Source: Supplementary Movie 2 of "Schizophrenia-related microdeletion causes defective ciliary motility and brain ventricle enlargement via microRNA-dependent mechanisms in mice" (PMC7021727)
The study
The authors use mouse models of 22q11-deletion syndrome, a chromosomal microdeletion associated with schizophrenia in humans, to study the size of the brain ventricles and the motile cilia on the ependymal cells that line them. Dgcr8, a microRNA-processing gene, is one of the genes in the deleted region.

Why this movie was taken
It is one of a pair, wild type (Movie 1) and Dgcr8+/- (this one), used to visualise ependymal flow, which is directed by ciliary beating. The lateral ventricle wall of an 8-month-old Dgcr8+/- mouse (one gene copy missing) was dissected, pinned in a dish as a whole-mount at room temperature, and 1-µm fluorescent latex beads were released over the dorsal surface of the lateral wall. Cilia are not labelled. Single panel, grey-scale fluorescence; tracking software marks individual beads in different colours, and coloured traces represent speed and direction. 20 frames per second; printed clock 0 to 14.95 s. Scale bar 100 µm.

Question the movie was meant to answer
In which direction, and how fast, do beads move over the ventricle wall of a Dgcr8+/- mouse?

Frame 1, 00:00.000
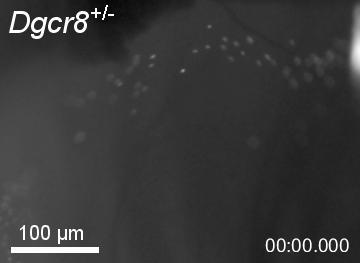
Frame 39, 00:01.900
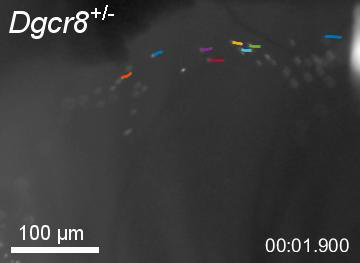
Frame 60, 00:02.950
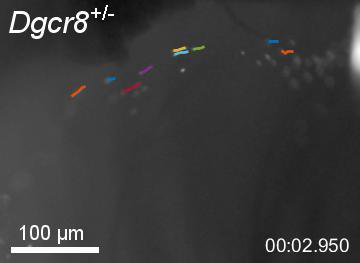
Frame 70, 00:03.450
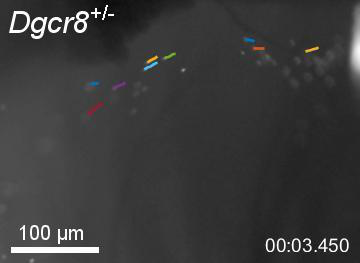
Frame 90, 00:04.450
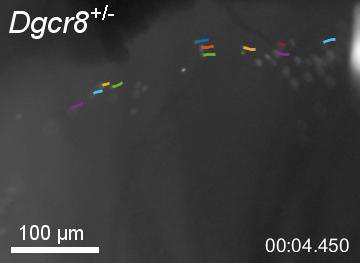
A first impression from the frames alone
Slow Dgcr8+/- flow may be a loss of the fast upper-arc segment, not a uniform slowdown. Most tracked beads here run at about 40-90 µm/s, near 60-70 on the upper arc, with no clear peak early on the path. According to the summary's comparison, which I cannot re-measure here, wild-type beads reach about 130-140 µm/s on the upper arc and slow to about 70-85 farther down, where Dgcr8+/- discs move at similar speeds. The genotypes may therefore differ in regional drive. Lower microRNA processing could affect cilia more in one ependymal domain, or the two films may sample different tissue or bead heights.

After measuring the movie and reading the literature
Mutant flow is slow all along the curve
In these two films the mutant bead stream moves at about half the wild-type speed along most of the measured path, not only on one fast stretch, and it speeds up again farther on, so the films do not show that the mutation removes one fast region.

What cannot be tested comes first: with one film per genotype, no landmarks and height known only from focus, neither a genotype effect on one region nor its cause can be established.

Ependymal cilia push a thin stream over the ventricle wall, and the paper asks whether losing one Dgcr8 copy slows it. The first reader suggested the mutant lacks only a fast early stretch.

The speeds it described are real. Mutant beads run at 58-72 µm/s up to about 270 µm, then about 52. Wild-type beads rise from 99 to 144 on the arc and decline to 64. On the arc, 30 of 30 mutant tracks are slower than the slowest of 19 wild-type tracks.

But the deficit is not confined to the arc. Mutant speed is 0.42-0.62 of wild type in 9 of 9 bins from 60 to 330 µm. The arc deficit equals that at 270-330 µm (ratio 1.02, 0.90-1.24). Against this, the arc deficit exceeds that at the source (0.73) and at 330-360 µm (0.78), though these rest on 1 wild-type and 2 mutant tracks, and the within-bead rise into the arc is weaker in the mutant, 1.10 against 1.27.

Where coloured tracks end, the mutant stream speeds up, in 16 of 18 traced beads (two traces unreliable), to nearly 100 µm/s by correlation, then falls to 22-27. These beads are out of focus. One of 2 usable off-stream mutant beads runs at 110-166 µm/s, sharp for part of its path. So wall speeds vary within this mutant film as much as between films. A faster off-stream lane was not seen in wild type (4 tracks).

My preferred account, inferred rather than shown, is that near-wall flow is patchy and the films sample different patches, in addition to the mild slowing in six mice per genotype. The paper's pooled plot shows mutant beads above the wild-type maximum (by eye), so fast beads are not lost overall. A near-proportional slowdown up to 330 µm is the main rival.

The paper gives no speed by position in the text, figures or supplements examined. The nearest opened study, PMC11870595, already maps local microflows and uneven beating. What remains new is a speed profile from one film per genotype.

Absolute speeds are unsettled, since the figure's scale bar and axis disagree with the movies' bars. Only relative speeds are used.

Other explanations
1. Nearly proportional slowdown of the whole stream by slower cilia: about 0.2. For: ratio about 0.5 in most bins from 60 to 330 µm; slower beating reported at 8 months. Against: profiles cross beyond about 350 µm; the 2-fold gap far exceeds Fig 2b's 0.83 by eye. It overlaps with the favoured account up to 330 µm.

2. Regional loss of fast drive (first reader): about 0.08. For: weaker within-bead rise into the arc (1.10 against 1.27), and ratios-of-ratios 0.73 and 0.78 against the thinly sampled source and 330-360 stretches. Against: 1.02 (0.90-1.24) against the well-sampled 270-330 stretch; the mutant's second fast patch; Fig 2b fast tail. Its decisive test, height-matched maps of several registered walls, cannot be run here.

3. Bead height or focus alone: about 0.05. For: many discs defocused. Against: sharp stream beads and the sharp lone bead differ about 2-fold in the same film, but depth of focus is too coarse to exclude it.

4. Tracking, frame or scale artefact in relative speeds: about 0.02. Two methods agree, no duplicates. Absolute units are unsettled: Fig 2a appears to crop these films, yet its 20-µm bar gives about 51 µm in 1 s for WT by eye, and Fig 2b shows about 300-370 µm/s.

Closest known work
PMC11870595 (opened, preprint; nearest): bead trajectories and beat-frequency maps in mouse lateral ventricle explants show local microflows and varying beat frequency; nNOS knockout has isolated slow-beating areas. Same: patchy near-wall flow. Differs: no Dgcr8, and direction rather than speed along one stream.

PMC7021727 (opened, source): slower mean bead speed, not resolved by position.

PMC5651853 (opened): three location-dependent ependymal cilia types by beat frequency and angle; no flow map.

PMC7017332 and PMC11104772 (abstracts only): third-ventricle flow network review; Katnal2 loss with faster beating.

Left as new: only the speed-along-path profile of one Dgcr8+/- and one WT film.

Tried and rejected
Deficit confined to the arc: not found against the 270-330 stretch nor isolated by ±60 µm shifts; thin bins point the other way and are reported. Tracking artefact: colour-free tracking and kymograph correlation agree on arc speeds. Duplicate frames, drift: none. Time trend: mutant arc r = -0.36, WT 0.12; judged too small for a 2-fold gap. WT off-stream beads: 4 tracks, medians 39-96, none above the WT stream, so a faster off-stream lane is seen only in the mutant film. My low-threshold off-stream search yielded mostly noise in the mutant film.

